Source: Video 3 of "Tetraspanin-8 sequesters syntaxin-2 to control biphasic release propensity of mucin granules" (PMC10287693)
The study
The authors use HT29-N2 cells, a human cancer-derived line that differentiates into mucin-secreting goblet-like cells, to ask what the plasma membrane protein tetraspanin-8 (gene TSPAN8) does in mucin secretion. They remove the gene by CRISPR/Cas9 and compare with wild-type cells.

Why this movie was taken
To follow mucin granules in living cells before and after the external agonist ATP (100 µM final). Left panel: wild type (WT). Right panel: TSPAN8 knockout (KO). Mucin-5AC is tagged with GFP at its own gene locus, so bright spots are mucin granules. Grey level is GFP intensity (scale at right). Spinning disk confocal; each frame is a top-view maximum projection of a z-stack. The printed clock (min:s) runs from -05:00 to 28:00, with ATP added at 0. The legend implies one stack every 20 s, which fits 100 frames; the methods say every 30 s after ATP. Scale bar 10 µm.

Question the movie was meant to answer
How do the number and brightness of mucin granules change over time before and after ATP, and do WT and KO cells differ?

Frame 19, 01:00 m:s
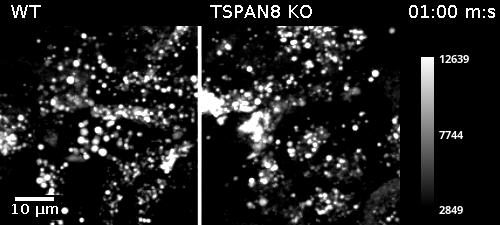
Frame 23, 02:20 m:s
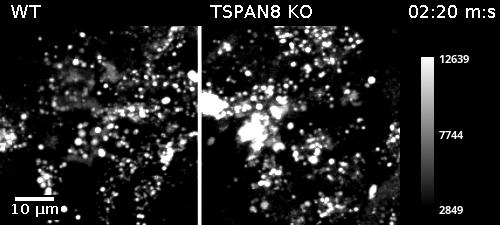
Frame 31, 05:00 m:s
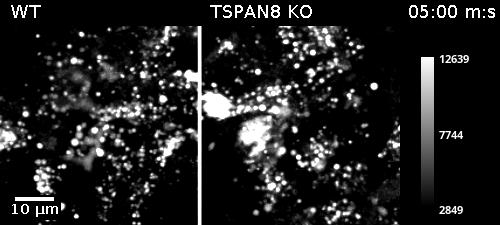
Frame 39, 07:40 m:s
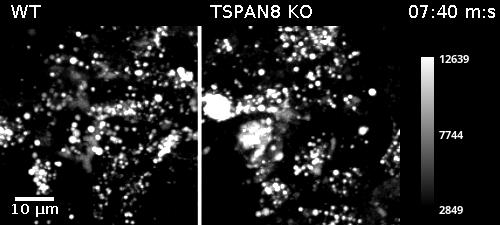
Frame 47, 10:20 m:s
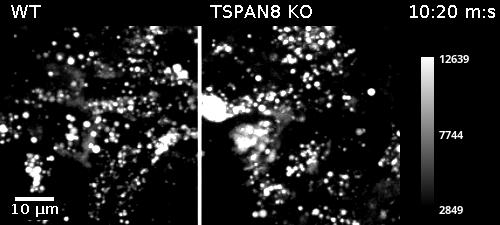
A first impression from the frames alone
Two-phase emptying: a flash within 20 s, then a faint oval ghost for at least seven minutes. Frames: a small dim spot at 01:00 saturates at 01:20 and is a faint oval by 01:40. The oval keeps a similar faint signal and elongated shape until it drifts to the panel boundary around 09:00-10:00. The notes recorded a remnant but not its persistence. Inference: emptying seems to stop part-way. A transient fusion pore that reseals, an insoluble gel core, or mucin stuck to membrane could do this. It suggests that a single event can release only part of a granule, so counts of lost spots and amounts of lost mucin need not agree.

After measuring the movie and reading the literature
A mucin spot flashes, enlarges, and lingers
After ATP, one small mucin spot flashes within one frame and becomes a larger oval that lasts at least seven minutes with more displayed signal than before, so it is not visibly emptied; released mucin swelling into a gel is the likeliest but untested cause.

What cannot be tested comes first: nothing here reports pH, membrane or access to the outside, so the mechanism is inferred. The measured claim is one oval, in one knockout movie.

The first reader described a granule that flashes within 20 s and then persists as a faint oval. The sequence is real. The spot is followed in small steps through the flash until the panel edge cuts it at about frame 43. Two isolated neighbours show no step in the flash frame.

Incomplete emptying does not follow. The displayed sum is about 1160-1520 before, at least 10295 at the saturated flash, 6431 one frame later, then near 4000. The oval covers about three times the area and shows more signal than the original granule. It looks like a remnant only beside the flash.

Known effects fit. An EGFP-tagged granule brightens when its acidic lumen opens to neutral medium, and the buffer here is pH 7.42. Mucin then takes up water, and swelling dims a maximum projection without loss. Depending on the hidden display floor, 58-112% of fitted content remains just after the flash, so substantial loss is not excluded.

Video 1 partly supports this. At ATP there are 28 new bright sites in formerly dark places, against 1-8 at other times; the unstimulated panel stays at 11-17. By eye, large round blobs replace small spots. Of 17 sites whose tracks held, 10 dimmed at the centre more than in a wide aperture, 6 did not dim, and 11 kept half their signal to the end. But persistence also holds for 14 of 14 unstimulated sites, and width does not separate ATP sites from other times. The tests show an ATP-timed response; they do not prove swelling.

Nor is the oval typical: of four knockout events viewed in the main movie it alone was seen for seven minutes.

The paper marks blobs above the apical surface as release (Fig. 2h,i) and told reviewers the display was saturated to show dim secreted mucin. It reports no single-granule course in the parts read.

Swollen, lingering secreted mucin is the best account, at about 70%. A fused granule still enclosed by its membrane, or one that resealed while neutral, remains possible. Lingering cargo after fusion is already described; what is left is a mucin-5AC example. The useful caution is that a lost spot need not be dispersed mucin. No genotype difference is claimed. A membrane-impermeant dye and a pH-insensitive tag, imaged every second, would decide.

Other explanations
1. Swollen granule still inside its fused membrane, pore open, content retained (about 12%). Same pixels; needs a membrane or extracellular dye.
2. Partial emptying, then pore resealing (about 10%). For: flash then plateau. Against: displayed signal never returns to the pre-flash level and the object enlarges. A resealed compartment that stays neutral is not excluded.
3. A different object moving in (about 2%). Against: steps of 2 px or less, dark surround.
4. Focus, saturation or display alone (about 3%). Against: a depth projection; 2 of 2 isolated neighbours show no step at frame 20. Saturation and the black floor do exaggerate the two-phase look.
5. Several granules fusing into one body (about 3%). No second source is seen beside this spot.

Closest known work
Nearest: PMC11795275 (passages opened): tPA-GFP granules in beta cells are faint until fusion, then fade gradually because tPA stays stuck to the membrane. Same bright-then-lingering pattern; different cargo and cell. Left as new: an example with mucin-5AC and a visibly enlarged body.
PMC4474633 (opened): EGFP-tagged granules flash as the pore neutralises the lumen, then lose signal; neutralising acidic organelles gives 2-3 fold brightening. Small neuropeptide cargo.
PMC3776272 (opened): review; mucins are packed dehydrated and take up more than 100-fold their mass of water soon after exocytosis.
PMC2882333 (opened): lamellar bodies of lung cells release content minutes to hours after fusion.
PMC6557626 (abstract only): restricted pores slow insulin release.
PMC10501449 (abstract only): pore dynamics of large vesicles in fly salivary gland.

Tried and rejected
Sudden-brightening search in the main movie: 33 WT and 55 KO candidates already before ATP, so not used to compare genotypes. Whole-panel registration: too coarse. Free-background fits hit their bound; redone at three fixed floors. Fixed-mask retention in Video 1: mixed by motion. Five hand-picked tracked blobs were replaced by all 28 isolated sites; of the five, one did not dim and two also lost wide signal. Persistence and blob width as tests of release: rejected, because neither separates ATP sites from controls. Video 2 depth profile: rejected, background rises too.

